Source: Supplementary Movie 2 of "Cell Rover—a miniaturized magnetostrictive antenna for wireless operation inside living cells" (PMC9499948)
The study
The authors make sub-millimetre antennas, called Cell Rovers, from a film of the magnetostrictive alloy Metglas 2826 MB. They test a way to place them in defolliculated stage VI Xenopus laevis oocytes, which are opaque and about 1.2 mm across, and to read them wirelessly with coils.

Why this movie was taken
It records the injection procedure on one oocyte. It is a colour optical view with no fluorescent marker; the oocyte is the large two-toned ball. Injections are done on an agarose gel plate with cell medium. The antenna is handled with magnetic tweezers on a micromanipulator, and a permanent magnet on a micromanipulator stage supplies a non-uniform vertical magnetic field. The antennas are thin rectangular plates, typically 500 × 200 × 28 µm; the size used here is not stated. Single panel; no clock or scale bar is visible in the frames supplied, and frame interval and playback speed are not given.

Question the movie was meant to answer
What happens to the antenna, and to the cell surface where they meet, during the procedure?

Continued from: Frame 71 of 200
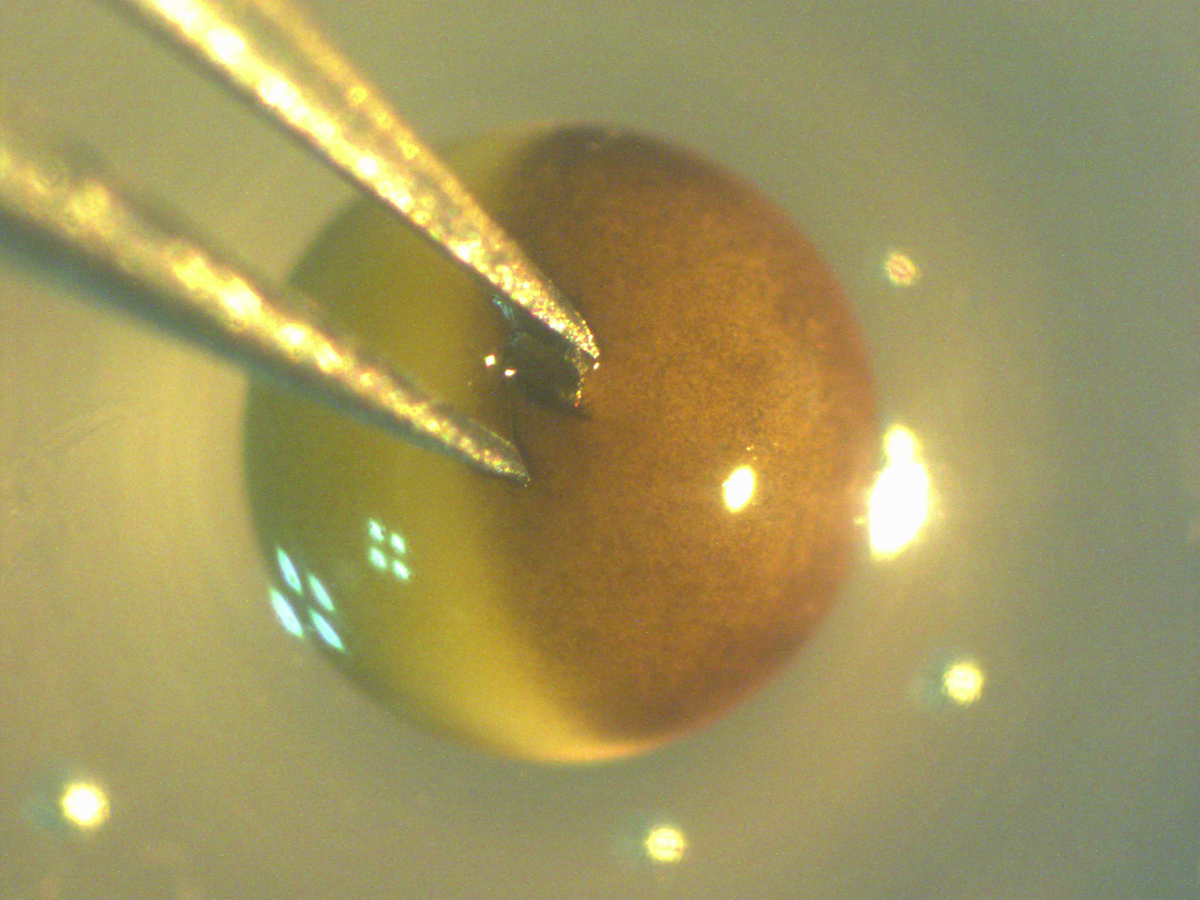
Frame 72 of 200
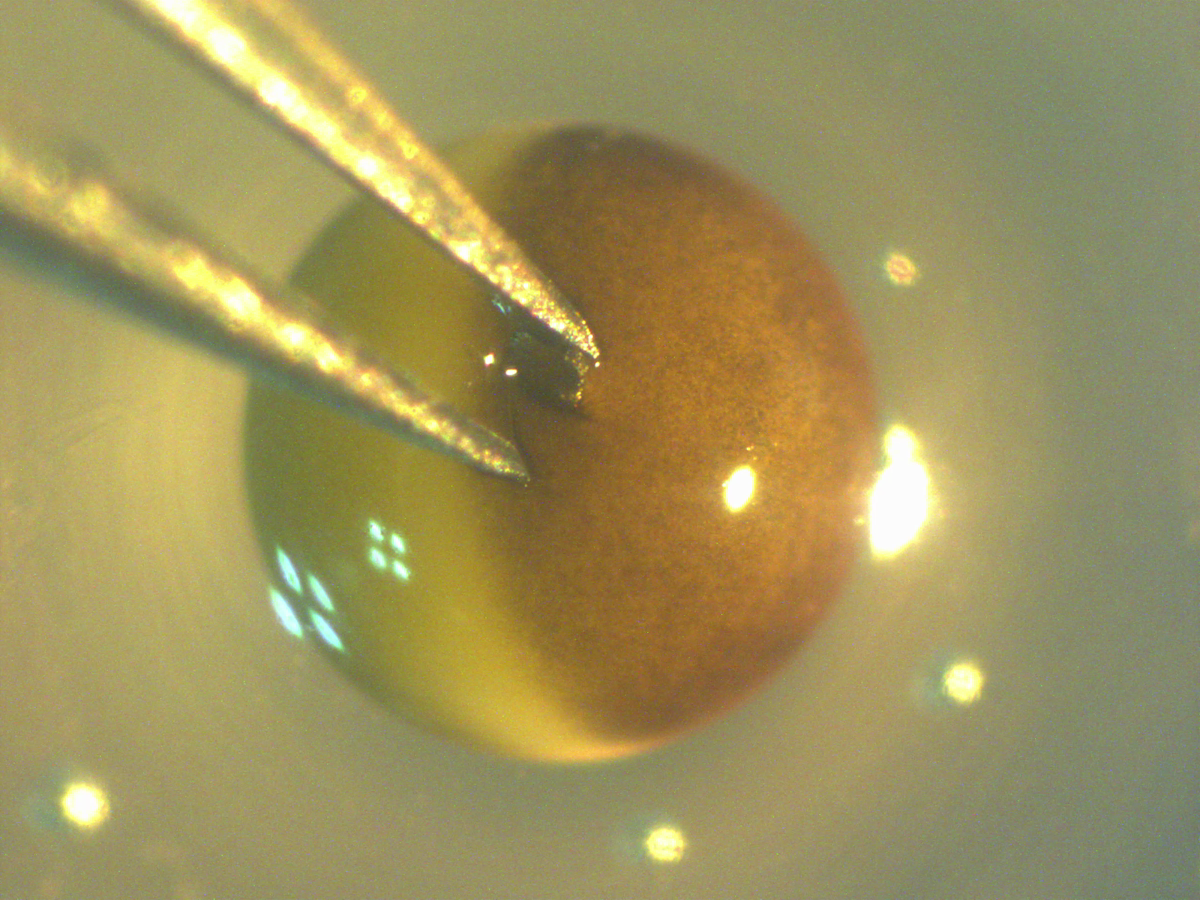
The oocyte did not visibly change over this single-frame step. Its outline, pigment boundary and mottled animal cortex stay in register. The antenna keeps its new position beside the tweezer tip, with the glints and exposed area left by the recent shift essentially unchanged.

That persistence suggests the plate has settled at a new balance between the tweezers' hold, any magnetic pull and whatever resistance the cell surface offers. If the envelope and cortex did give way slightly, the yielding has not run on into a fast tear. An elastic surface under steady load would behave this way, but so would a plate that merely tilted against the tweezers without loading the cell, and slow viscoelastic creep would not show in one frame. No yolk escapes and no pigment gathers at the contact site, so entry and wounding both remain undemonstrated.

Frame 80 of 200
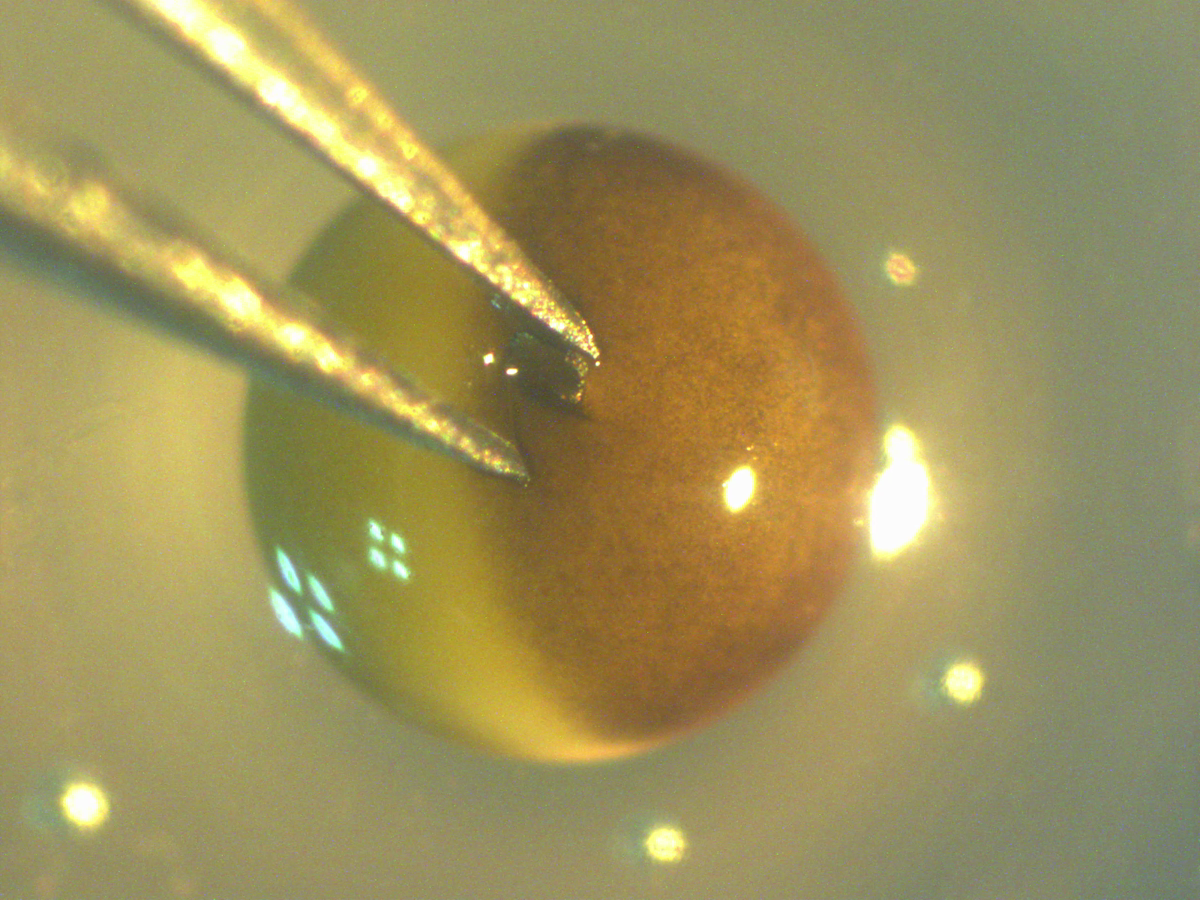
The oocyte and antenna hold the balance they reached after the earlier shift, with no visible further entry. The cell's outline, pigment boundary and animal cortex stay in register, and the plate remains exposed beside the tweezer tip. Its lower edge and nearby glints differ only marginally from before, too little to call movement. Faint changes in the light over the medium beside the vegetal half leave the cell margin untouched, so they do not indicate leaking yolk.

The longer hold makes it less likely that the earlier shift began a progressive tear. If the plate is loading the surface, the vitelline envelope and cortex are probably resisting with little creep, though a plate supported mainly by the tweezers would look the same. The pigment around the contact site still neither puckers nor gathers, so there is no visible wound closure, and a breach hidden under the plate remains untested.

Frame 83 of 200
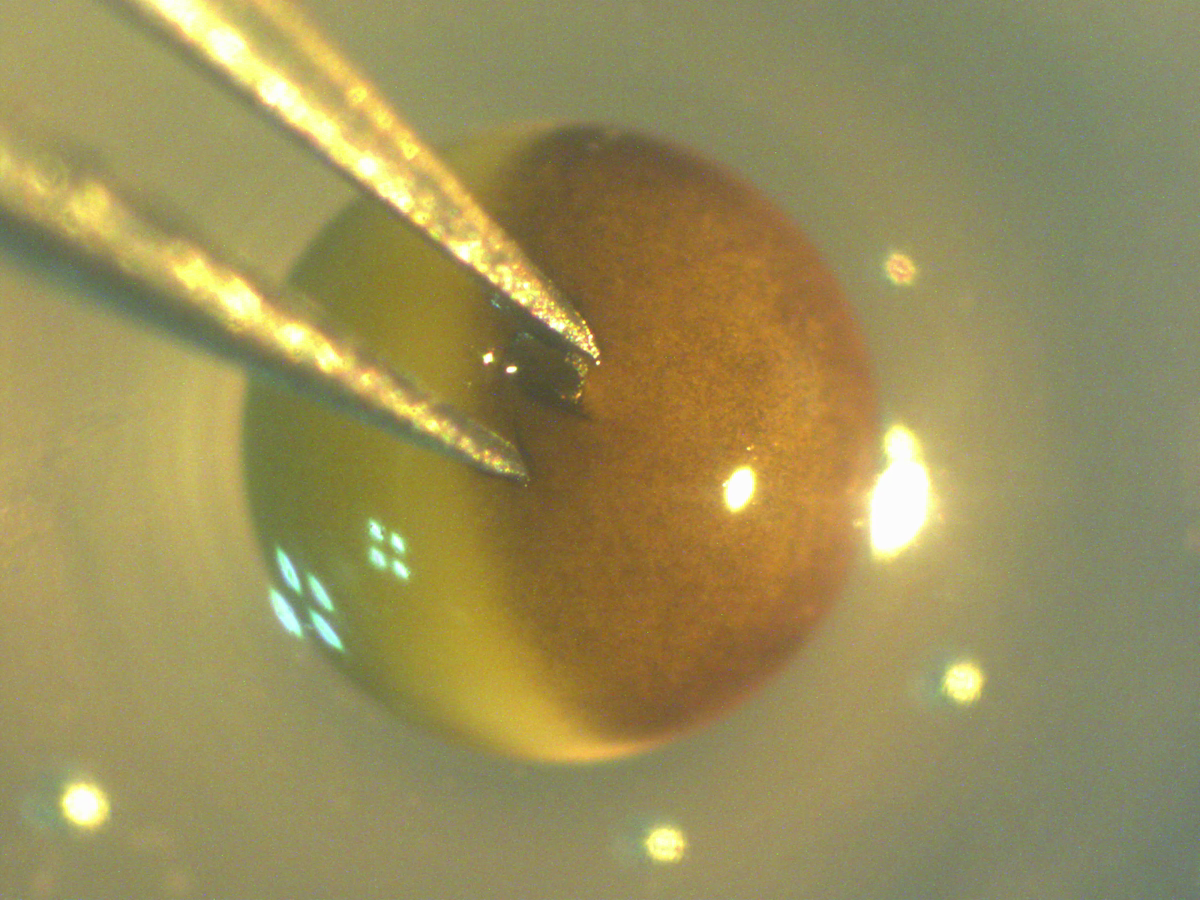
The oocyte did not visibly change over these three frames. Its outline, pigment boundary and mottled animal cortex stay in register, and the antenna keeps the same exposed area and glints beside the tweezer tip, so it neither sinks in nor pulls away.

The only change lies outside the cell, where the broad bright patch in the medium beside the vegetal half fades into fainter bands. It is unlikely to be leaking yolk, because the vegetal margin next to it stays sharp and no material streams from the cell. Light refocused by a slight movement of the medium's surface, or altered by equipment moving nearby, is more probable. If that equipment is the magnet, any change in its pull has not yet moved the plate visibly against the envelope and cortex. Entry through the surface and a wound response both remain unseen.

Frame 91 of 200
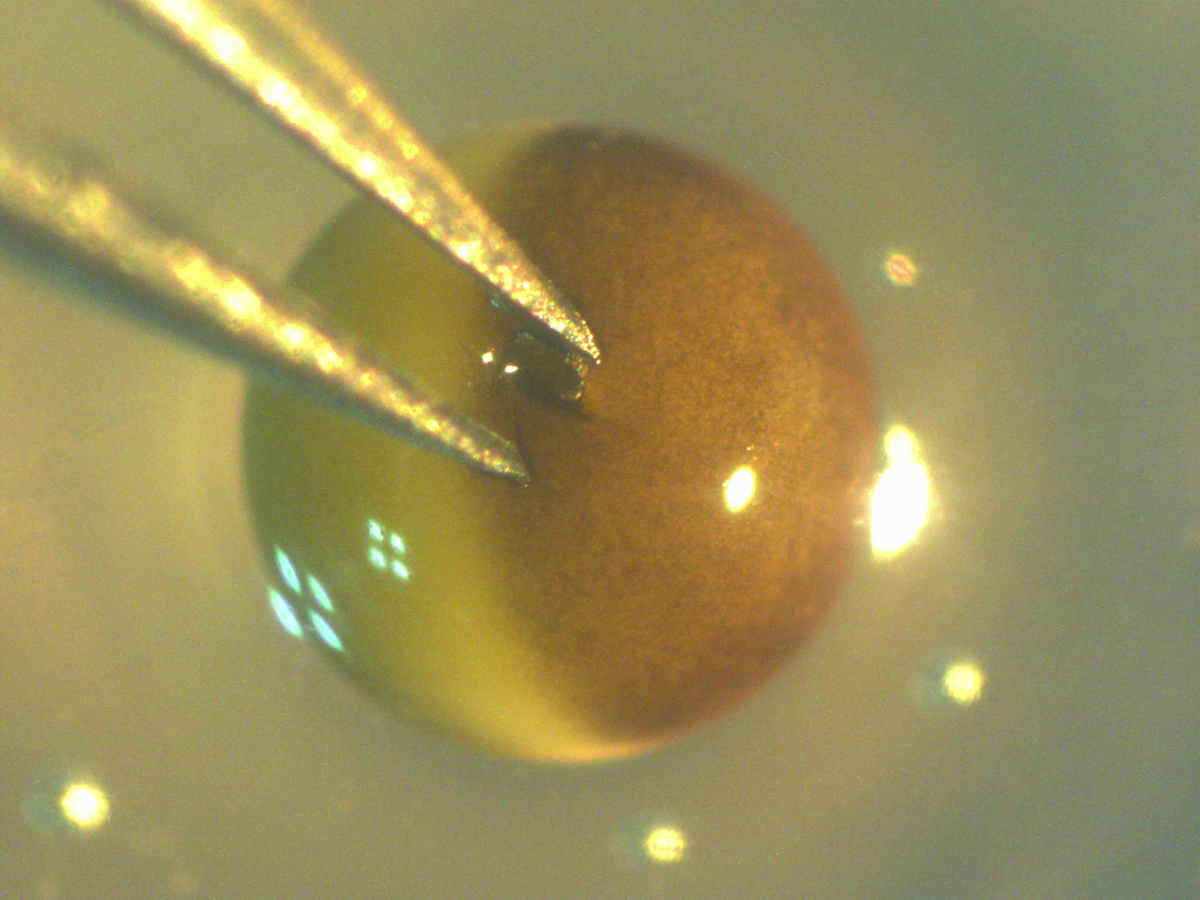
The oocyte holds steady, and the antenna stays where it was. The cell's outline and pigment boundary stay in register, the vegetal margin remains sharp, and no yolk or pigment escapes into the medium. The pigmented cortex beside the plate, which had crept slightly earlier, shows no measurable movement for most of these frames.

The plate's lower edge keeps its position, and its glints shift by no more than a couple of micrometres. The fine lines that have run from the plate toward the lower tweezer tip since the start are fading rather than deepening, so they give no sign of a new fold in the envelope and cortex. A thinning liquid film around the plate is a likelier reason for their loss than a slit closing in the surface, though this view cannot prove it.

Most of the plate that was exposed before is still exposed, so penetration is not shown. No pigment gathers around it, so there is still no visible sign of wound closure.

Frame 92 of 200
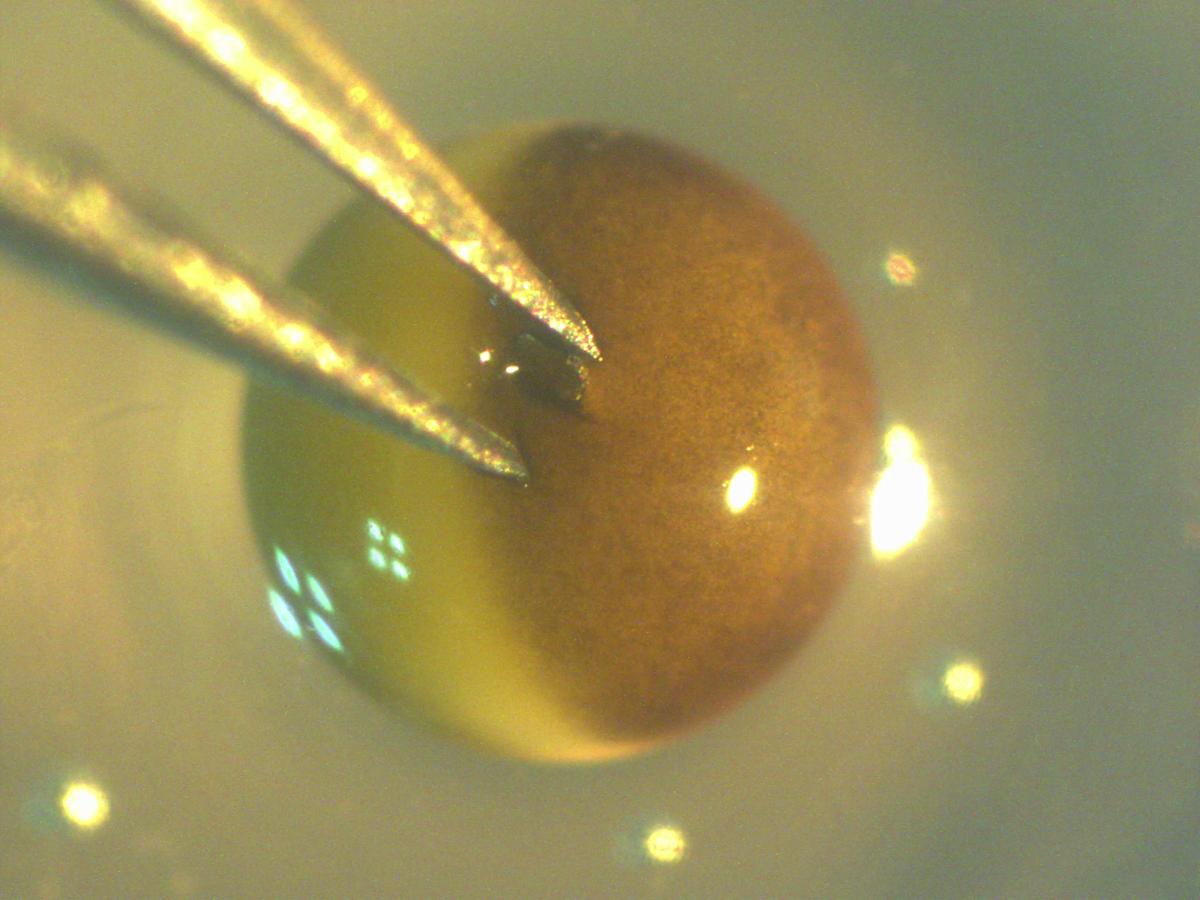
The antenna begins to move again in this single frame, while the oocyte as a whole does not visibly change: its outline, pigment boundary and vegetal margin stay in register. The faint bands that appear in the medium beside the vegetal half stop at a sharp cell edge, so they are more likely shifting light than escaping yolk.

At the contact site the plate's two small glints jump farther apart, by about 7 µm, and its lit edge dims, while the tweezer tips stay put. This is a larger step than in the preceding frames and would fit the plate tilting or settling against the surface, but one frame cannot separate that from a change in the liquid film around it. The nearby pigmented cortex has not yet moved by a measurable amount, so any dimple is still shallow. Much of the plate is still exposed and no pigment gathers around it, so neither penetration nor wound closure is shown.

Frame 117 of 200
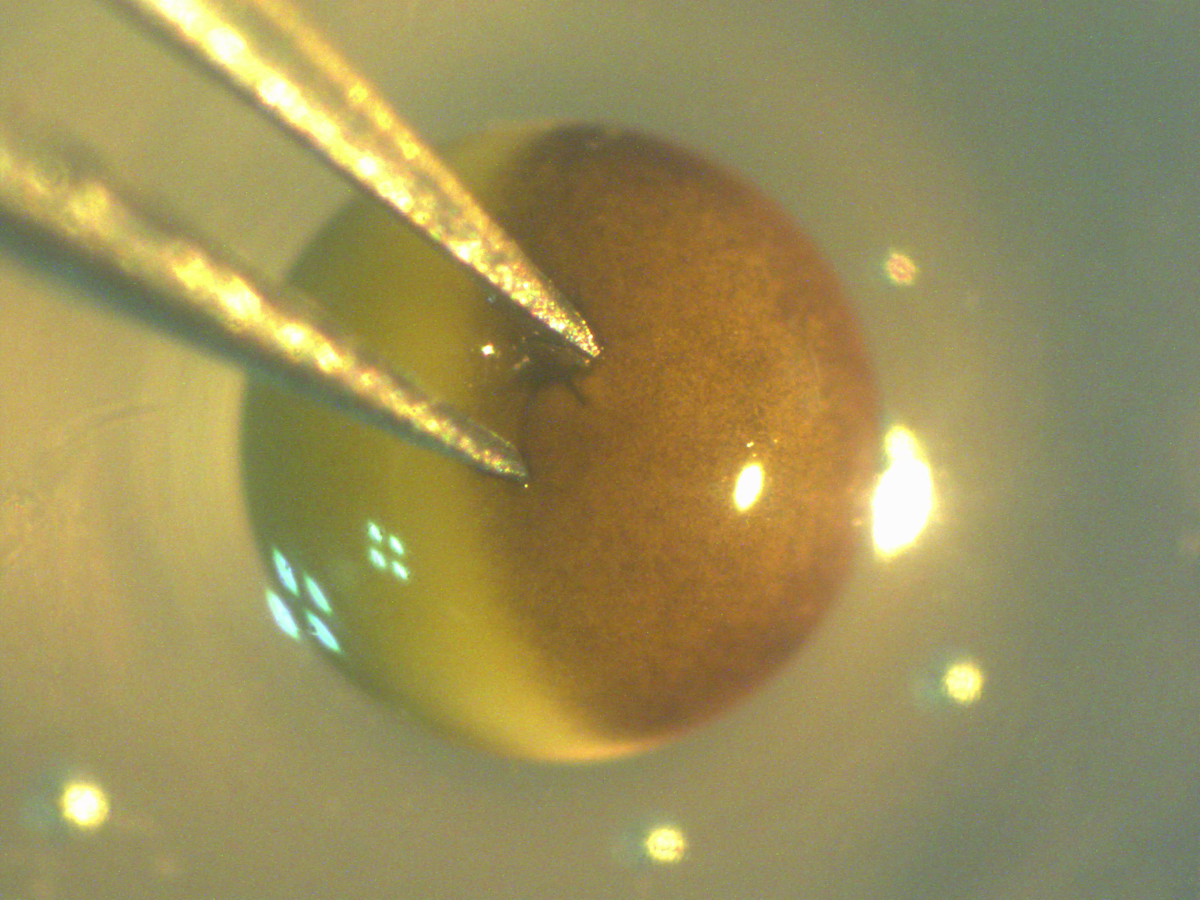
The antenna is now going down into the oocyte, and the surface is being drawn in with it. From about frame 95 the plate's exposed area shrinks until only a dark remnant is left beside the upper tweezer tip. The tips stay put, so a downward pull from the magnet is the probable driver.

As the plate sinks, dark creases lengthen and branch outward from its corner, with a fainter curved one toward the lower tip. The vitelline envelope and cortex are probably buckling into radial folds as they are dragged inward. The pigment itself reports the drag: close to the plate it moves toward it by about 12 µm, but only about 1 to 4 µm farther out over the animal hemisphere, so most of the strain is local. The highlight on the animal surface also drifts by about 15 µm, consistent with a change in curvature or tilt beyond the contact site.

The plate may have pierced the membrane or may still sit in a deep, stretched pocket. No yolk escapes, and the folds and the pigment shift follow the plate's descent, so they need not mean actomyosin wound closure.

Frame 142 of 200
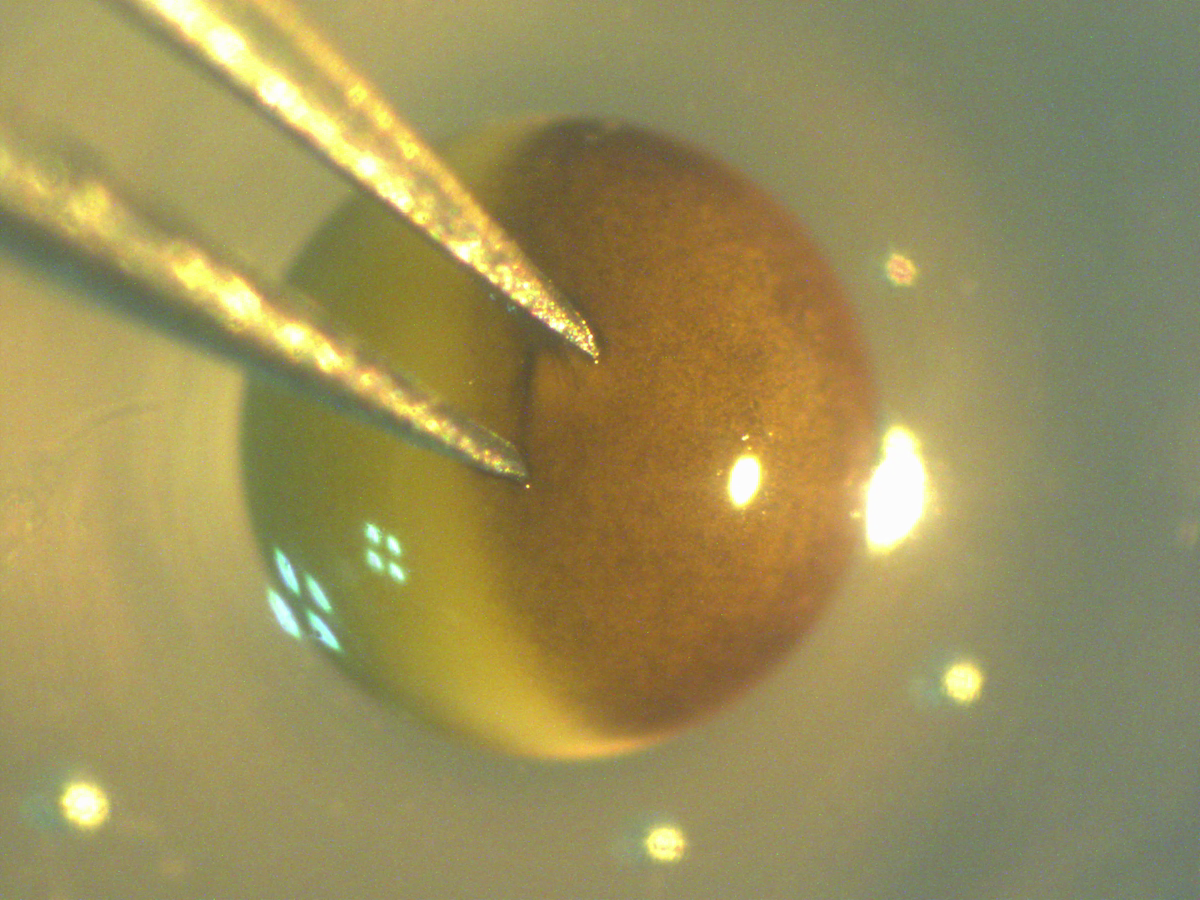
The antenna has now gone out of sight below the oocyte's surface, and the cortex is closing into a single narrow cleft where it went down. The end is abrupt: the last exposed plate goes between about frames 126 and 128, its glint is gone by frame 131, and a dark line then stands out between the stationary tweezer tips. At about 0.2 mm, scaled to a 1.2 mm cell, this line would suit a typical plate entering short edge first.

Over the same frames, settling by about 142, the oocyte itself shifts. Its margin beyond the upper tip moves out by nearly 10 µm, the opposite margin follows by about 4 µm, and the pigment across the animal hemisphere slides about 8 to 13 µm the same way. The cell was probably held or pressed by the plate and has now been let go, rolling or resettling slightly. A sudden breakthrough would release it like this, but so would the plate merely leaving the tweezers while still in a deep pocket, so membrane crossing remains unproven.

The radial folds weaken as the line sharpens, so drag on the envelope and cortex is easing, although the pigment beside the cleft has not sprung back. No yolk escapes and the cell stays nearly round; a typical plate would add only about 0.3% to its volume. Pigment darkens only along the cleft, which passive closing explains as well as actomyosin contraction.

